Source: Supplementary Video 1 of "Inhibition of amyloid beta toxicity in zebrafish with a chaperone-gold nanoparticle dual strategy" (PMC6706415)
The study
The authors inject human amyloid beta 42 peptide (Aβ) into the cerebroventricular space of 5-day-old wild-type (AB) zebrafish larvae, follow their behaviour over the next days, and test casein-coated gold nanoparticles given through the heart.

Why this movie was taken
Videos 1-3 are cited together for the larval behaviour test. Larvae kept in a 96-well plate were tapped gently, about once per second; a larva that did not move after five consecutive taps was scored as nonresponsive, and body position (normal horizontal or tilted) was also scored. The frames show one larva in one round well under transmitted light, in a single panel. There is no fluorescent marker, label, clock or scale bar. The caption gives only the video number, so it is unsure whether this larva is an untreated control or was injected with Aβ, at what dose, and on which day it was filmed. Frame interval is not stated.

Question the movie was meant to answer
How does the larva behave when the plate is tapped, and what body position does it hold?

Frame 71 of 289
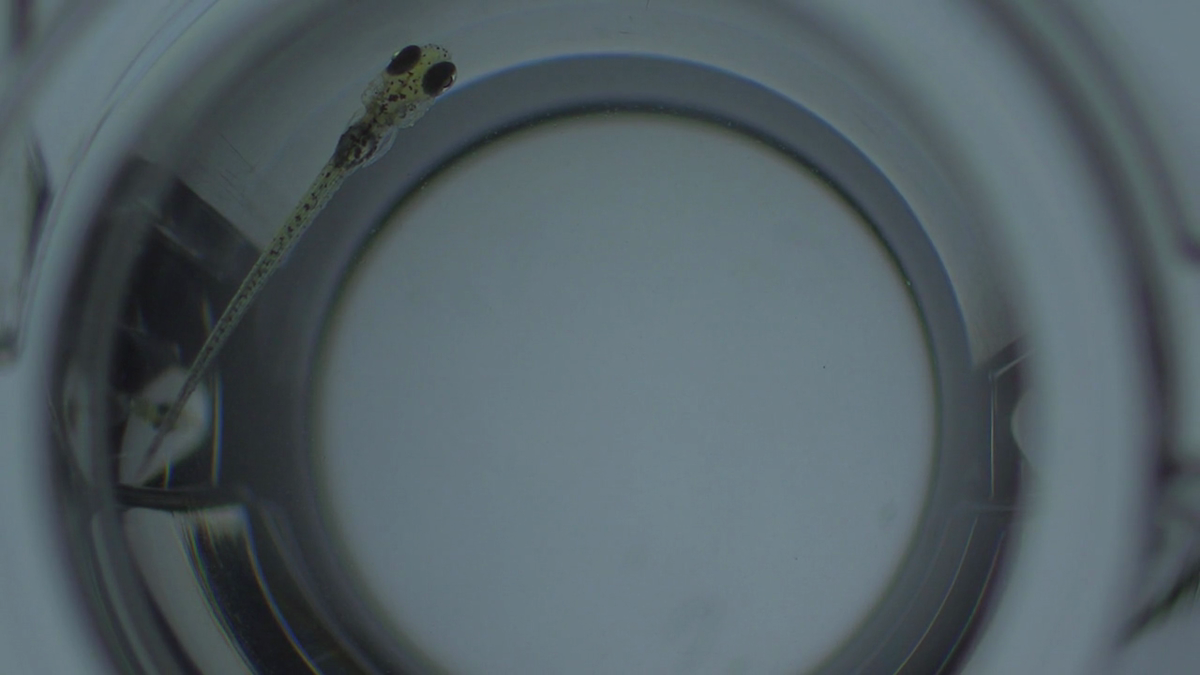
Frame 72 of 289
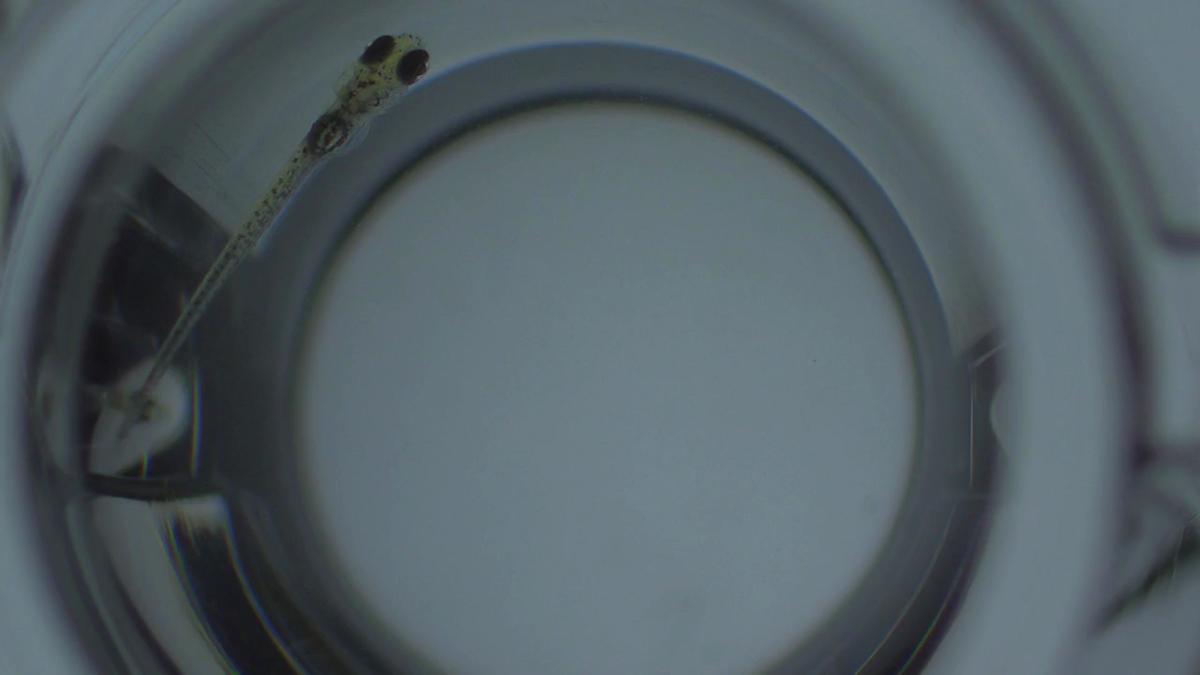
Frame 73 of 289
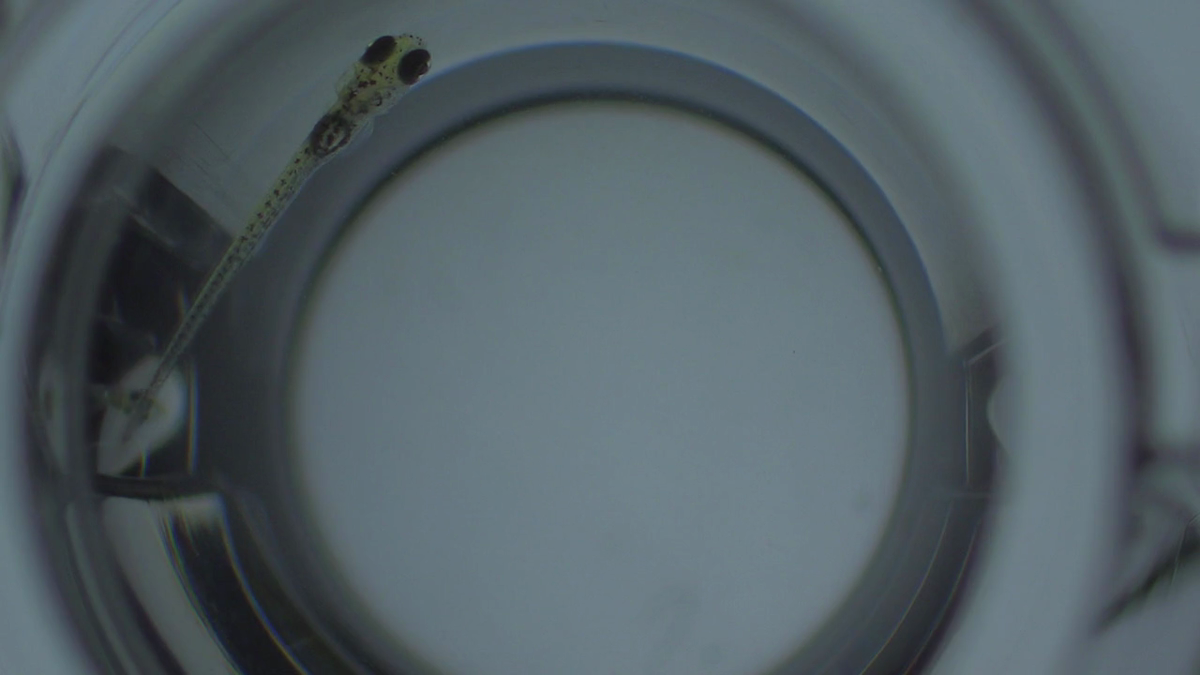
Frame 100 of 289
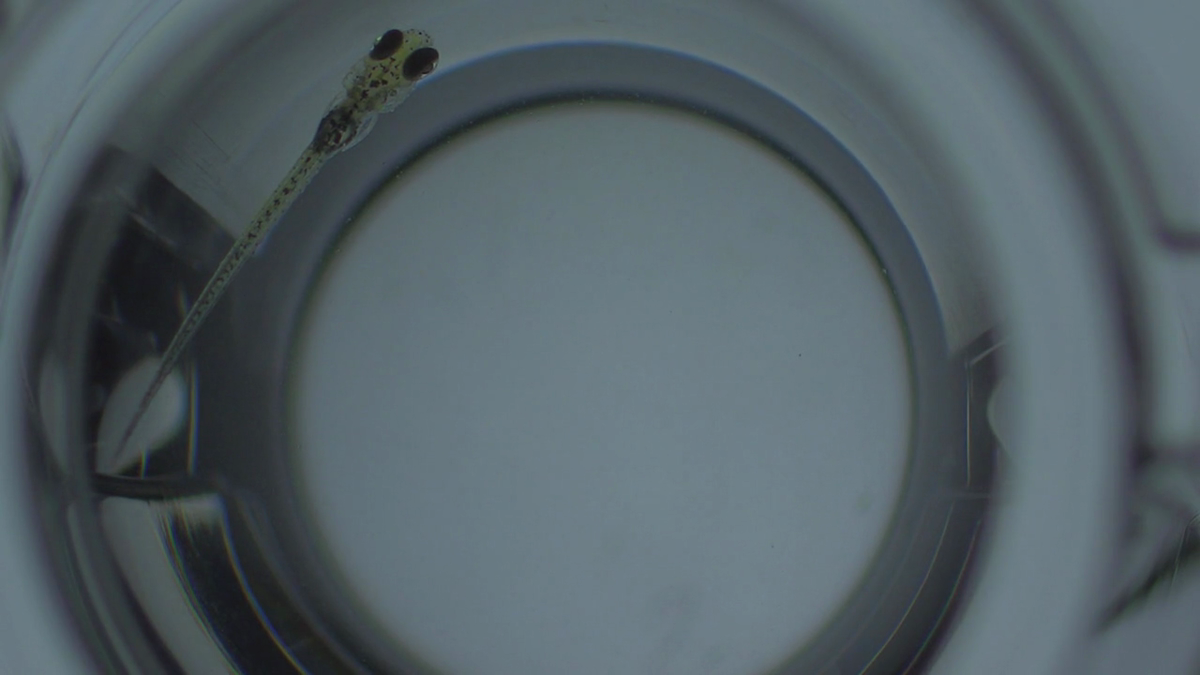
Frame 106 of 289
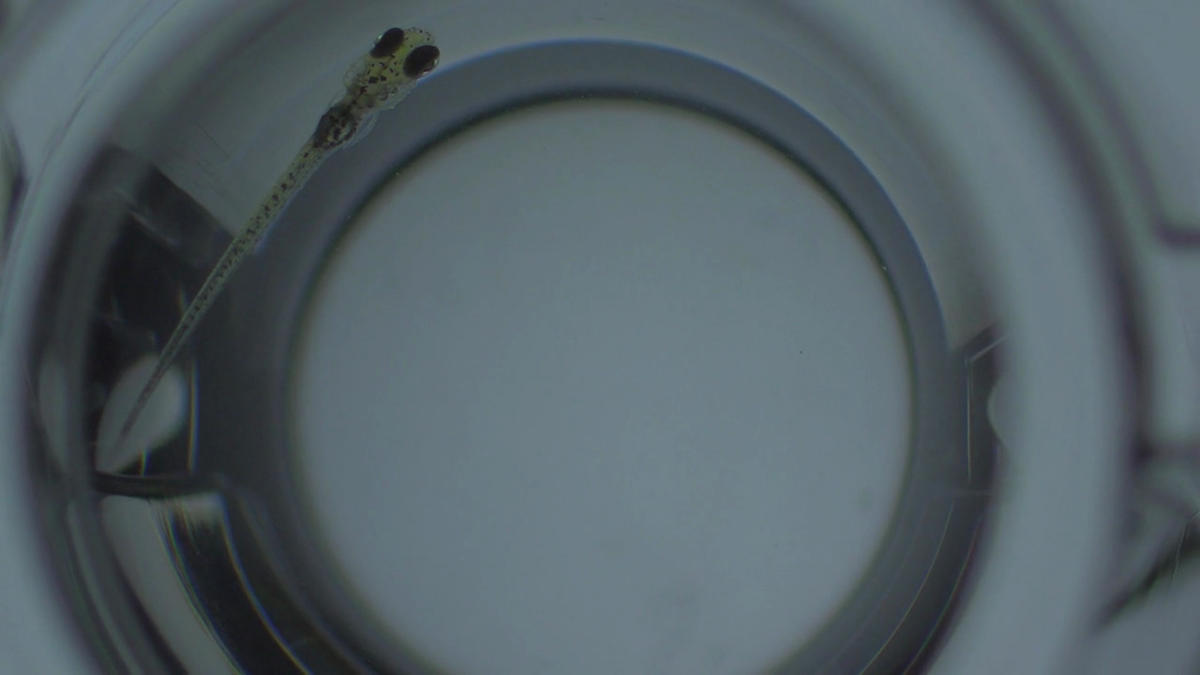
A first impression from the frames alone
Paired pectoral fin stroke without a visible C-bend after a tap. Seen: the well jolts at frame 72. Both pectoral fins then swing out at about 74-75 and are folded by 76. The body advances about 1% of its length with the trunk on the same heading, when the well is nearly still. Known: in other larvae both fins swing out at the start of long-latency startles, while fins stay folded in the fast Mauthner-type startle. Inference: hearing or vestibular sensing, hindbrain or spinal fin drive and fin muscle work at least partly, while large axial drive is absent or missed. This could be a weak startle cut short before the trunk component, or a vestibular balance correction. A score of moved or not moved would hide such a partial response.

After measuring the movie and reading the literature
Hard knocks make one larva flick its fins
After two of four knocks, one zebrafish larva briefly opened both front fins, with a clear small tail wave the first time and a weaker one the second, which looks like an ordinary single weak swim stroke and not a startle that lost its trunk part.

A larva lying along the wall of its well is jolted at frame 72. The first reader saw its two pectoral fins swing out with no body bend, and suggested a startle cut short before the trunk joined in, or a balance correction. A paralysed larva, high-speed video and the identity of this larva would be needed to settle the cause; none is available.

The fins are real. They are folded while the well moves most, out at 74-75 and folded again by 76-77. Their signal reaches 21-23 robust SD, while open water never passes 3.6. The well is then nearly still, and the larva advances 4.5 px, about 0.9% of its length, along its own axis.

The trunk and tail are not silent. At 75 the tail carries a plain S-wave, with a shape residual of 3.24 px against at most 0.88 in 200 quiet frames. There is no C-bend, but there is a small axial movement, seen one frame after the fins. That undercuts a response stopped before its trunk component.

The stroke occurs in 2 of 4 jolt clusters. The second, at 199-203, has a weaker axial change (1.49 px) and happens partly while the well moves, so it is poorer evidence. The fins do not swing out at 101-106 or 247-254. The two strokes follow the two largest jolts, which happens by chance 1 time in 6.

The jolts also seem to roll the larva: two pigment rows show instead of one, and the view returns within 1-3 frames of the fins opening in both events. After 252, without a stroke, it recovered slowly and incompletely. But at 105-106 a smaller change recovered in one frame without fins, so righting by the stroke is only a plausible inference.

The best reading is a single weak swim stroke, perhaps helping the larva right itself. Larvae commonly open both fins together as a slow swim starts (PMC4097112). Rolled larvae recover by swimming or a slight bend, often with fin movement, though they manage without fins (PMC10006170). A weak long-latency startle remains possible, but published ones bend about 167 degrees (PMC3281131). Passive water motion is less likely but not excluded.

Videos 2 and 3 cannot test it: fins are unresolved. The source paper counts immobility and imbalance; nothing I read there mentions fins or this larva's treatment. Fig. 5 was not opened. A yes-or-no score may miss small movements, but nothing here links this one to amyloid. The behaviour is ordinary.

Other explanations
1. Weak or partial long-latency startle: about 13%. For: both fins open in unison and are seen out before the tail wave, as in long-latency C-bends. Against: the trunk part is not missing in the named event, heading hardly changes, and the published bends average 167 degrees with a 117 degree turn. The boundary with a weak swim stroke cannot be drawn at this frame rate.
2. Fast C-bend hidden between frames: about 5%. For: frame interval unknown, 72-73 blurred. Against: almost no net turn or displacement.
3. Passive opening by water motion, or surface ripples distorting the tail image: about 9%. For: strokes follow only the two strongest jolts, debris near the tail also moves, and in the second event the well is still moving. Against: in the first event fins are folded at peak motion (72) and open at 74; the rim and the window under the tail keep their place at 75. Not excluded without a paralysed larva.
4. Imaging artefact: under 1% for the fins. Frames 199 and 247 are warped, but 74-76 are sharp with a still rim.

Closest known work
Nearest: PMC4097112 (opened in passages): larval fins commonly abduct together at the start of a slow-swim bout, then alternate; fin beats without the body axis occur but are uncommon. Same: paired fin opening with small axial movement. Differs: not tap-evoked, no roll.
PMC3281131 (opened in passages): acoustic long-latency C-bends include both fins abducting, short-latency ones do not. Same: sudden mechanical or acoustic trigger, unison fins. Differs: large bend and turn there, none here.
PMC10006170 (opened in passages): roll-tilted larvae recover by swimming or a slight body bend, often with rhythmic fin movement; fins contribute only partly. Same: inferred roll and recovery with fins. Differs: chamber tilt, not a tap.
PMC6783269 (opened in passages): vestibular coordination of fins and body in spontaneous climbing.
Left as new: only that such a stroke is visible in this tap assay. One search on amyloid and tapping returned no matching title.

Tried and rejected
Heartbeat spectrum to get the frame rate: no usable peak. First fin trace against a fixed background flagged nothing, even strokes visible by eye, so it was replaced by a local-median trace that finds them. No video metadata in the sandbox. Trunk phase correlation at 74-75 discarded because the repeating pigment and the changed view alias it. Frame 247 shape residual rejected as frame warping. A strict claim that the fin stroke is needed for righting was dropped because of the recovery at 105-106 without fins.

